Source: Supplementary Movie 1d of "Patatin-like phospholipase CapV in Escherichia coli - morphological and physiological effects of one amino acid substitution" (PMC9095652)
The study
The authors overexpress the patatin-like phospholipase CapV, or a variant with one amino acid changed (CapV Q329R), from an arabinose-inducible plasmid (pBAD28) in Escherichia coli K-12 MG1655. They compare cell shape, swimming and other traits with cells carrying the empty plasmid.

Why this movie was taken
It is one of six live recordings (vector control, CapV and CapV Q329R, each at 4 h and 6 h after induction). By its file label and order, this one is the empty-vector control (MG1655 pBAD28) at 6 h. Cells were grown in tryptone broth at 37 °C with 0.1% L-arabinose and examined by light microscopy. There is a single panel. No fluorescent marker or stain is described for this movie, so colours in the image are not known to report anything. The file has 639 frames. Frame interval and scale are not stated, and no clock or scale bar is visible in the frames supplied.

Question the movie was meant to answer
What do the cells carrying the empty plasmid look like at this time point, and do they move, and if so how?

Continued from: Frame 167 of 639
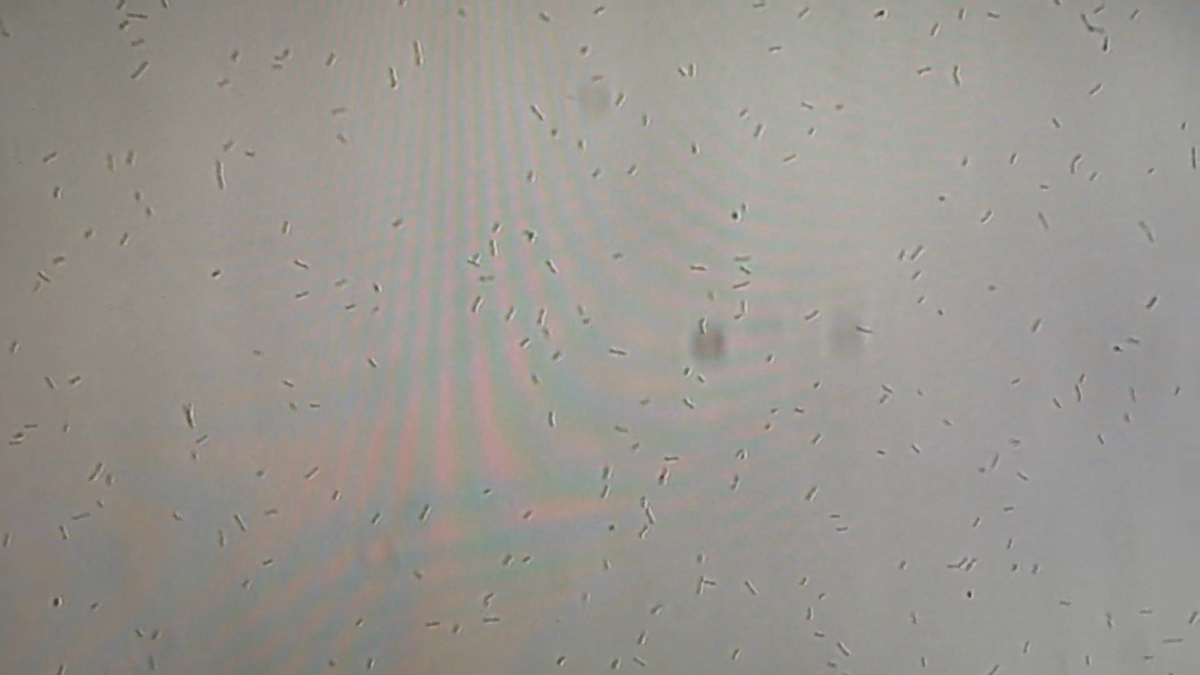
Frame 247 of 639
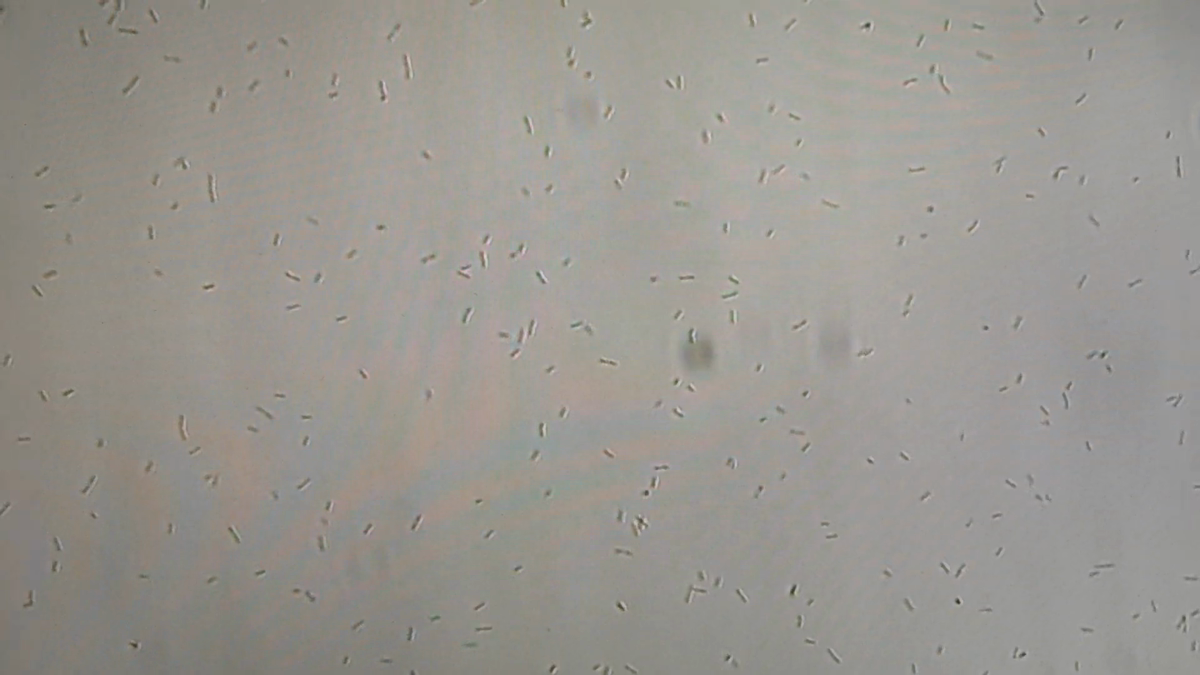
Most control cells still rest near the glass, but one loose cell now makes a long directed trip. Left of and below the centre, a small, faint rod starts below a stationary rod, crosses over it and continues almost straight toward the upper edge for about twelve body lengths, at a nearly constant pace of one body length every six or seven frames. The stationary rod is not pushed aside, so the traveller is probably at another depth. Brownian motion would not hold a heading this long. The other fastest cells across the field, mostly faint ones, also head toward the upper edge, so a shared current in fluid off the glass is the simplest explanation; swimming along it is not excluded.

Slower cells do not share that heading: about as many go toward the lower edge as the upper. One travels two to three body lengths roughly across the long path and stops almost end to end with a stationary rod, and above it a loose cell closes on a neighbour until they lie side by side. A single uniform drift, favoured at frame 167, is therefore too simple: flow probably strengthens away from the glass, with some slower motion that it does not explain. I see no tumble. These new contacts are encounters, not divisions, and the cells stay short.

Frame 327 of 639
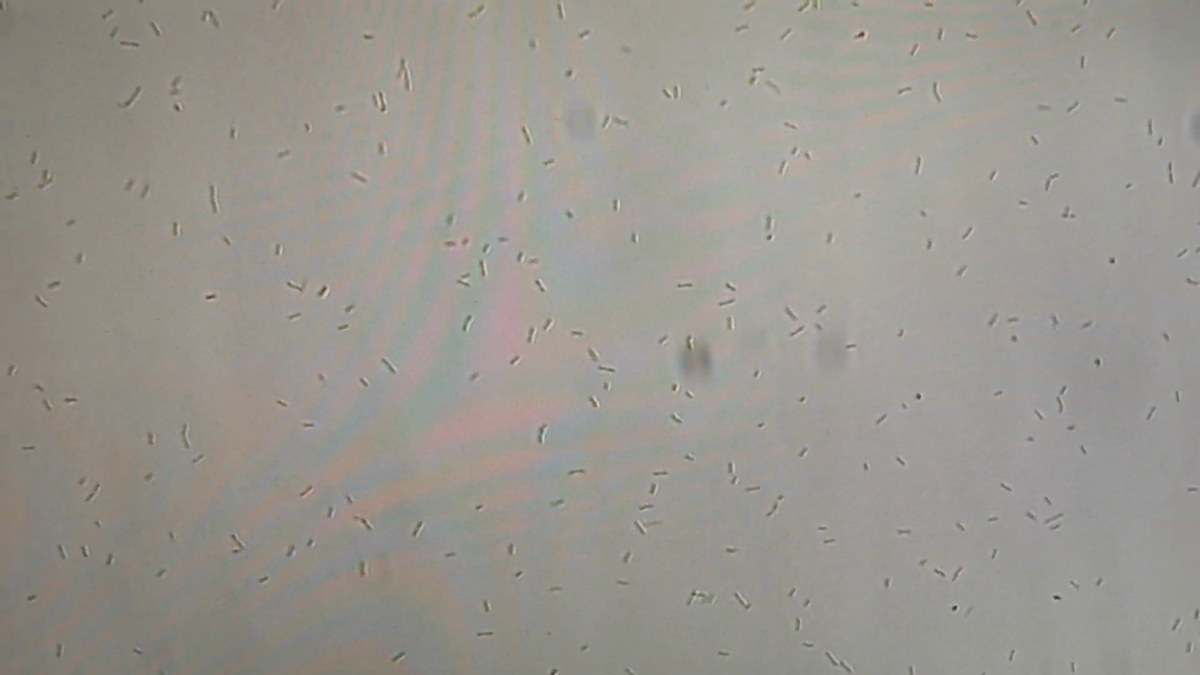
The fluid off the glass keeps carrying faint control cells toward the upper edge, while slower cells beside the anchored ones go their own ways. The faint cell that crossed the stationary rod by frame 247 holds its course for about twelve more body lengths, and nearly all the other fastest cells in the field share its heading. That is what a common current would do, though this cell also lies mostly lengthwise along its path, so swimming with the flow is possible.

Left of centre, two or three small rods pass a pair of stationary rods, covering several body lengths fastest at first and then slowing; their identities are less certain where they crowd together. A rod farther down shifts about three body lengths across those headings, then almost stops. Slow cells head in every direction, so one uniform current cannot account for them; weak flagellar propulsion, or flow slowed and bent near the glass, could. I see no clear tumble.

Beside another stationary rod, a small partner moves about a body length away, then returns to its side. This suits Brownian wandering and shows that such separation need not mean division. The cells remain short, with no filaments.

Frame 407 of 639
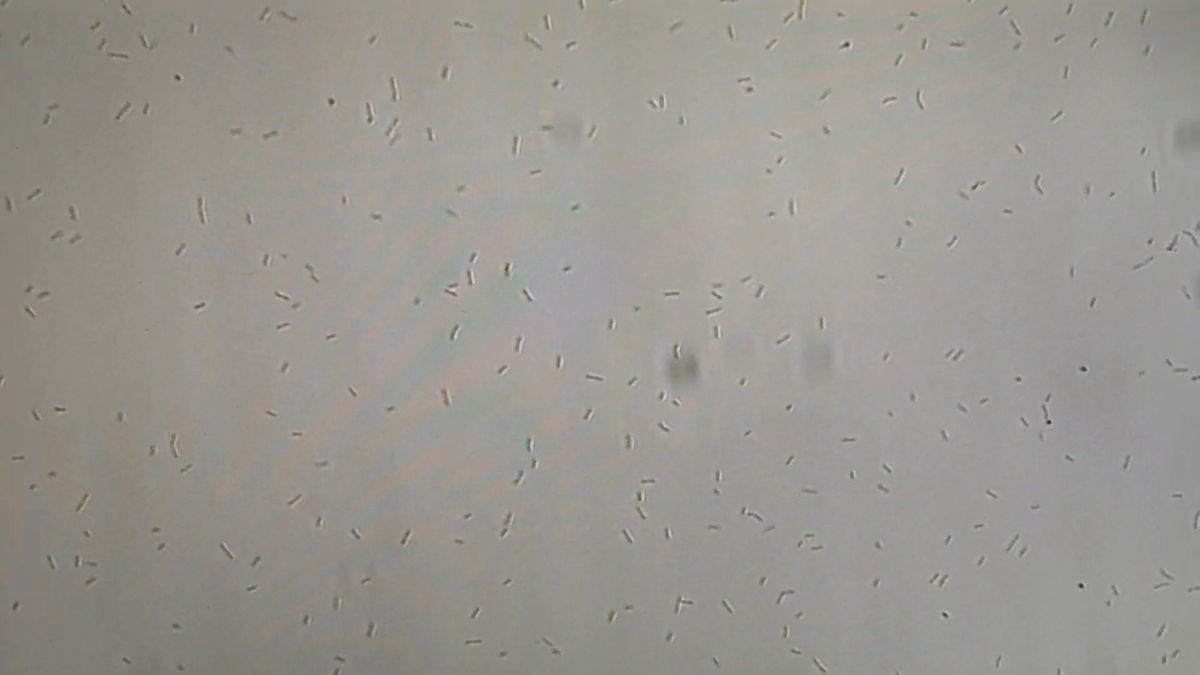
Loose control cells keep moving among anchored neighbours, and one of them travels in a way that simple swimming does not explain. Left of centre, a relatively long rod crosses open ground at a nearly steady pace for about three of its own lengths, after allowing for the whole-field shift. It swings from oblique to almost upright and only partly back, and its path runs more than 50 degrees off its long axis. A flagellar bundle should push *E. coli* mainly along that axis. Yet this cell also moves across the upward heading of the fast, faint cells, so the current that carries those does not explain it alone; a slower local flow near the glass, or an off-axis push from few flagella, is a guess.

Below it, two short rods move toward the lower edge by about three to four body lengths, while a faint one moves a similar distance toward the upper edge. In the upper part of the field, right of centre, another short rod goes almost straight for two to three body lengths, stops, and leaves on a heading turned by more than a right angle. That could be a run ended by a tumble, though with no flagella visible it remains one possible case.

Near the long rod's path, an overlapping pair slides apart until nearly end to end, probably because contact was loose. The cells remain short.

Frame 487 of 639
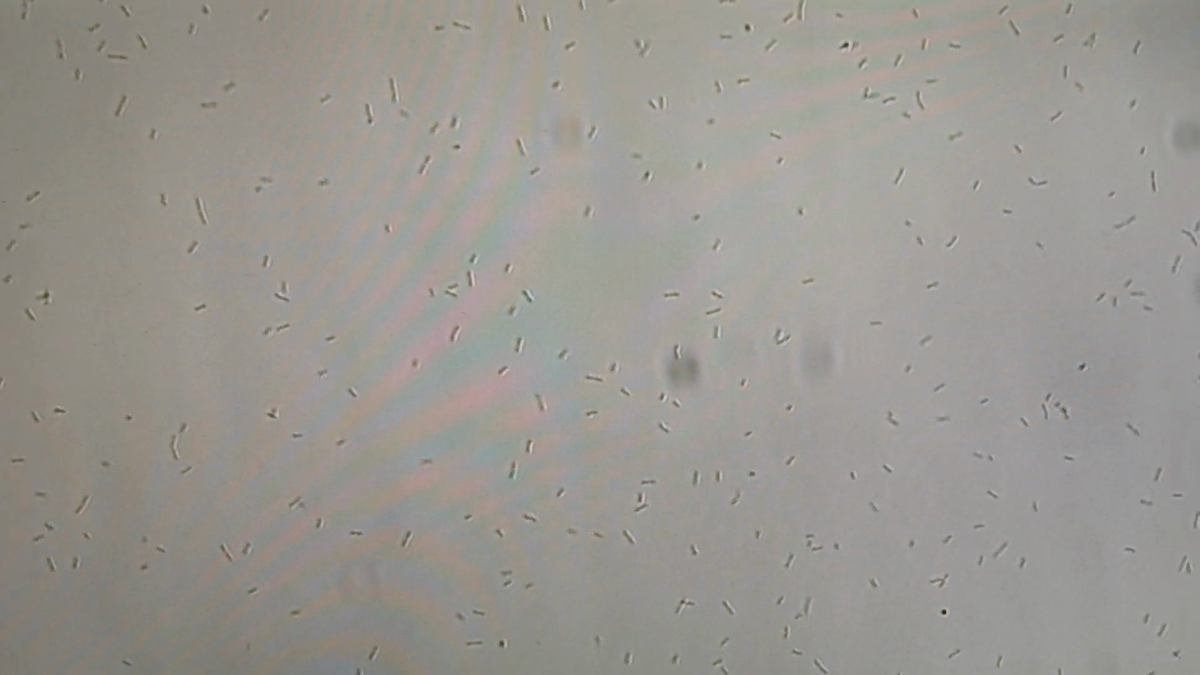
The loose control cells now show two kinds of travel side by side. The relatively long rod I followed at frame 407 goes on sideways, about four of its own lengths past stationary neighbours. It blurs partway and sharpens again, so it is probably changing depth as it travels. Left of it, a small, nearly level rod moves toward the upper edge for about nine of its own short lengths, also broadside to its axis. A flagellar bundle should drive *E. coli* mainly lengthwise, so this small rod is more likely carried, and its heading is that of the shared current. The long rod moves across that current, so its cause stays open.

Below them, a third small cell covers about eleven body lengths toward the upper edge and then bends its course, and its long axis stays within about ten degrees of its path throughout. That is how a swimming cell should move, although a rod lined up by shear in the current could look the same while it goes straight.

A further cell creeps the opposite way to the long rod, and another slides slowly toward the lower edge until it lies across a stationary rod. Brownian rotation adds to all of these. That last overlap is a chance contact, and I see no tumble or division. The cells stay short.

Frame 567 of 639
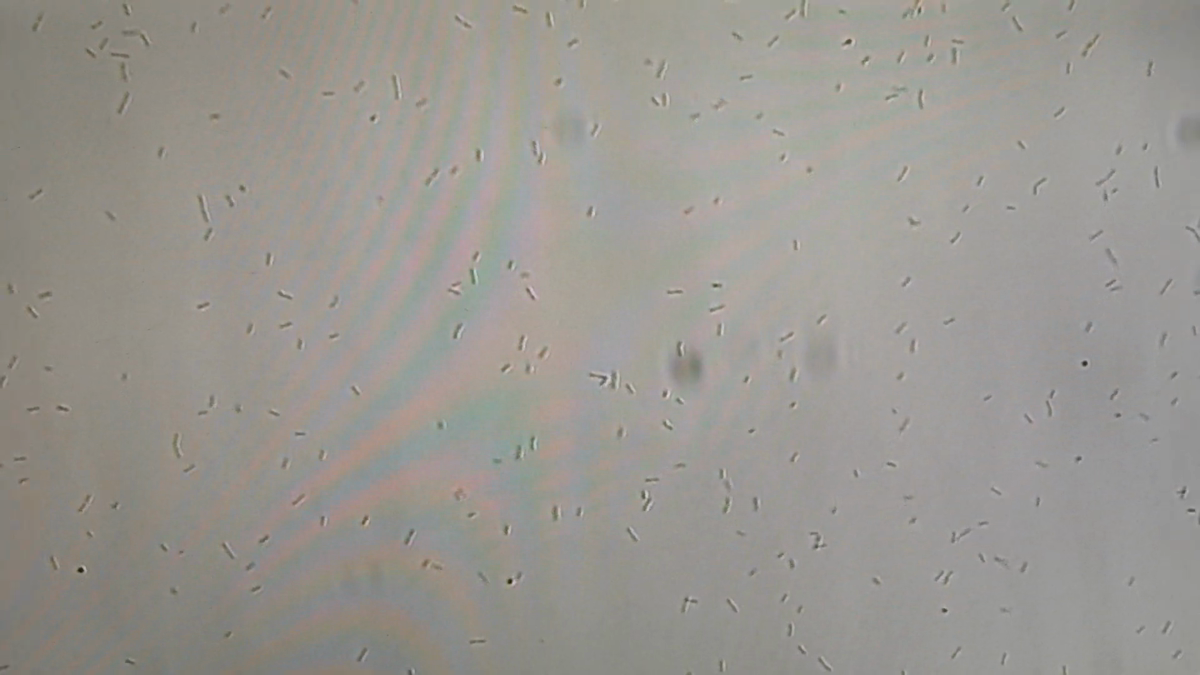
A control cell now steers itself through a turn, the best evidence so far for working flagella. Left of and a little below the centre, the small cell that travelled lengthwise before frame 487 runs across the field, curves round and heads back, turning through about 160 degrees along a smooth arc a few body lengths wide. Its body rotates with the path, staying within about 20 degrees of it for most of the turn. A uniform current would not bend one cell back among stationary neighbours, and a passively carried rod need not keep pointing along its track, so weak swimming near the glass is the better reading; in other work *E. coli* swimming beside a surface follows circular paths [PMC4438609].

The long, broadside-moving rod, probably the one followed since frame 407, advances about three of its lengths. It joins a stationary rod about halfway through the interval, shifts to that rod's far side and stays in the cluster, perhaps lodged or held by surface adhesion. A short, foreshortened rod left of them moves about four body lengths toward the lower edge, while a faint cell below travels six to seven body lengths toward the upper edge, passing a stationary rod without displacing it. The fastest cells elsewhere still head mainly toward the upper edge, so current and self-driven motion probably coexist. The cells stay short, without filaments.

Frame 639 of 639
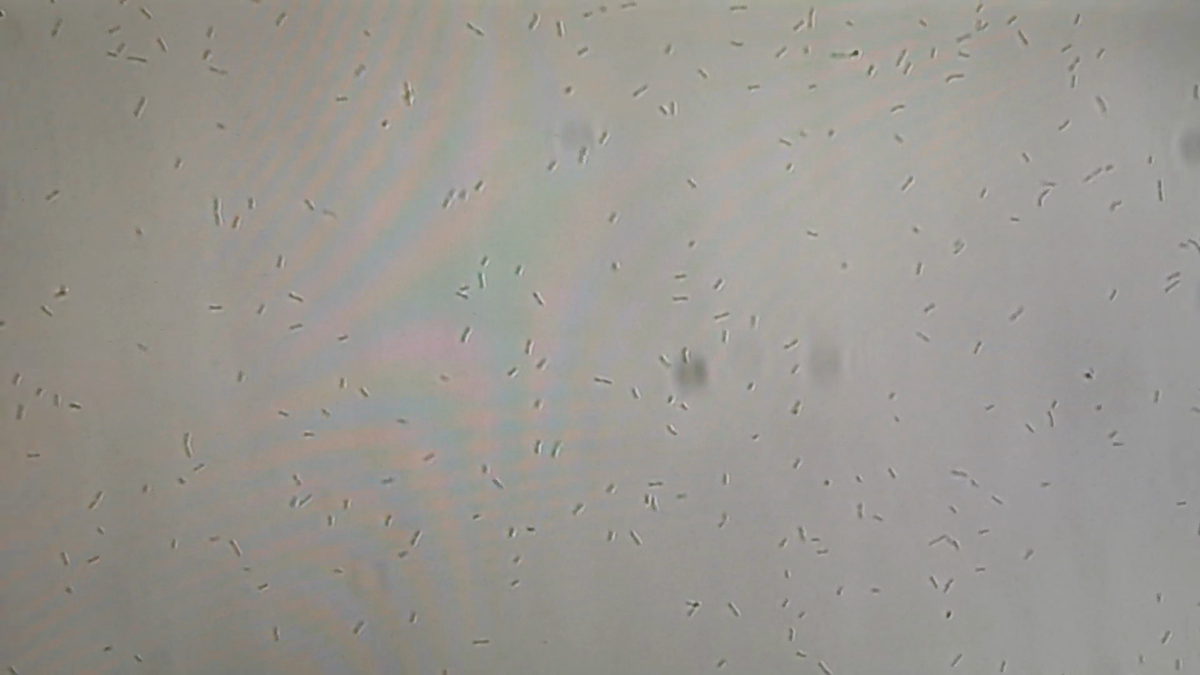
The control cells end the movie with another self-steered turn among neighbours held near the glass. Just right of and below the centre, a small rod moves level, curves toward the lower edge and comes back, reversing its heading over about seventy frames. Its long axis turns with it from level through upright to level again. This repeats the U-turn seen by frame 567, and because neighbouring anchored rods stay still, swimming explains it better than flow.

Left of centre, a faint cell leaves a touching pair and travels steadily toward the upper edge for about six or seven body lengths, while a compact, probably tilted cell moves about four body lengths in nearly the opposite direction. Currents layered by depth could carry both, though weak swimming is possible. In the pair left behind, one rod slides across its partner and finishes alongside it, so this contact is loose rather than a division in progress. Nearer the centre, a short rod leaves the cluster first, and the long rod that had stopped there then creeps past the stationary cell and leaves too, so its halt at frame 567 was temporary contact, not lasting adhesion.

The cells remain short, without filaments. Overall, a current carries the fast, faint cells, and at least two slow cells near the glass probably swim weakly; vigorous run-and-tumble swimming is not seen.

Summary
*E. coli* builds a stiff rod-shaped wall and divides at mid-cell by an FtsZ-guided septum; motile cells swim by turning flagella. These cells carry pBAD28 without capV, so arabinose induces no phospholipase from it. From frame 1 to 639 nearly all stay short, with no long filaments, as expected if division has kept pace with growth. I saw no division completed; the frame interval is unknown.

About half the cells hold their places, probably resting on or stuck to the glass. Loose cells tip between rod and dot (frames 25, 95–103, 129), which suits Brownian rotation. The travellers form two groups. The fastest, mostly faint and so probably off the focal plane, nearly all head toward the upper edge throughout, which means a shared current. Slower ones head in every direction, and close neighbours do not match each other, so that current does not explain them. Two slow cells make smooth U-turns with the body turning along the path (frames 487–567 and 567–639), which suits weak swimming near the glass. A few rods travel broadside (frames 407–567). Touching pairs repeatedly meet and part, mostly through loose contact.

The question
The movie answers the shape part clearly and the movement part mostly. Control cells are short, mostly separate rods in frames 1 to 639; a few are longer or bent, none strikingly filamentous. Companion recordings labelled as CapV and CapV Q329R at 6 h show long filaments, so these cells look like a control. The hour and strain cannot be confirmed from the images: the companion labelled as the 4 h control is a fluorescence time lapse, and two other bright-field recordings also show short rods.

About half the cells barely move. Others rock or tip in depth, are carried by a current, or move slowly on their own headings. The two U-turns make weak flagellar swimming likely in at least some cells. One straight path that ends in an abrupt turn (frames 323–383) may be a run and a tumble, but I saw no vigorous run-and-tumble. Without a time scale, visible flagella or a non-motile reference, the share of swimming cells and their true speed stay unknown.

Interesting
First, small cells curve back through about 160 degrees or more with their bodies following the path (frames 487–567, 567–639). They could be swimmers held near the glass by hydrodynamic attraction, or local eddies turning passive rods. I favour swimming, with fair confidence. A ΔmotA strain with tracer beads in sealed chambers would separate these.

Second, a long rod travels 50–80 degrees off its own axis and across the shared current (frames 327–567). Few or badly bundled flagella, or slow flow near the glass, could do this; I am unsure. Labelled flagella and a record of focal depth would tell.

Third, many rods keep their relative positions throughout while others roam beside them. The population may differ in surface attachment, through type 1 fimbriae or flagella, or some cells may simply have settled. The persistence is clear, the cause a guess. Compare fimA and fliC mutants on plain and passivated glass, then apply gentle flow.

Fourth, a few longer or slightly bent rods remain so, including an anchored one toward the left edge whose length hardly changes (frames 1–639). They could be predivisional cells, joined siblings or cells with delayed division. My confidence is low, as no septum is resolved. Membrane dye, FtsZ fluorescence and timed growth imaging would tell.

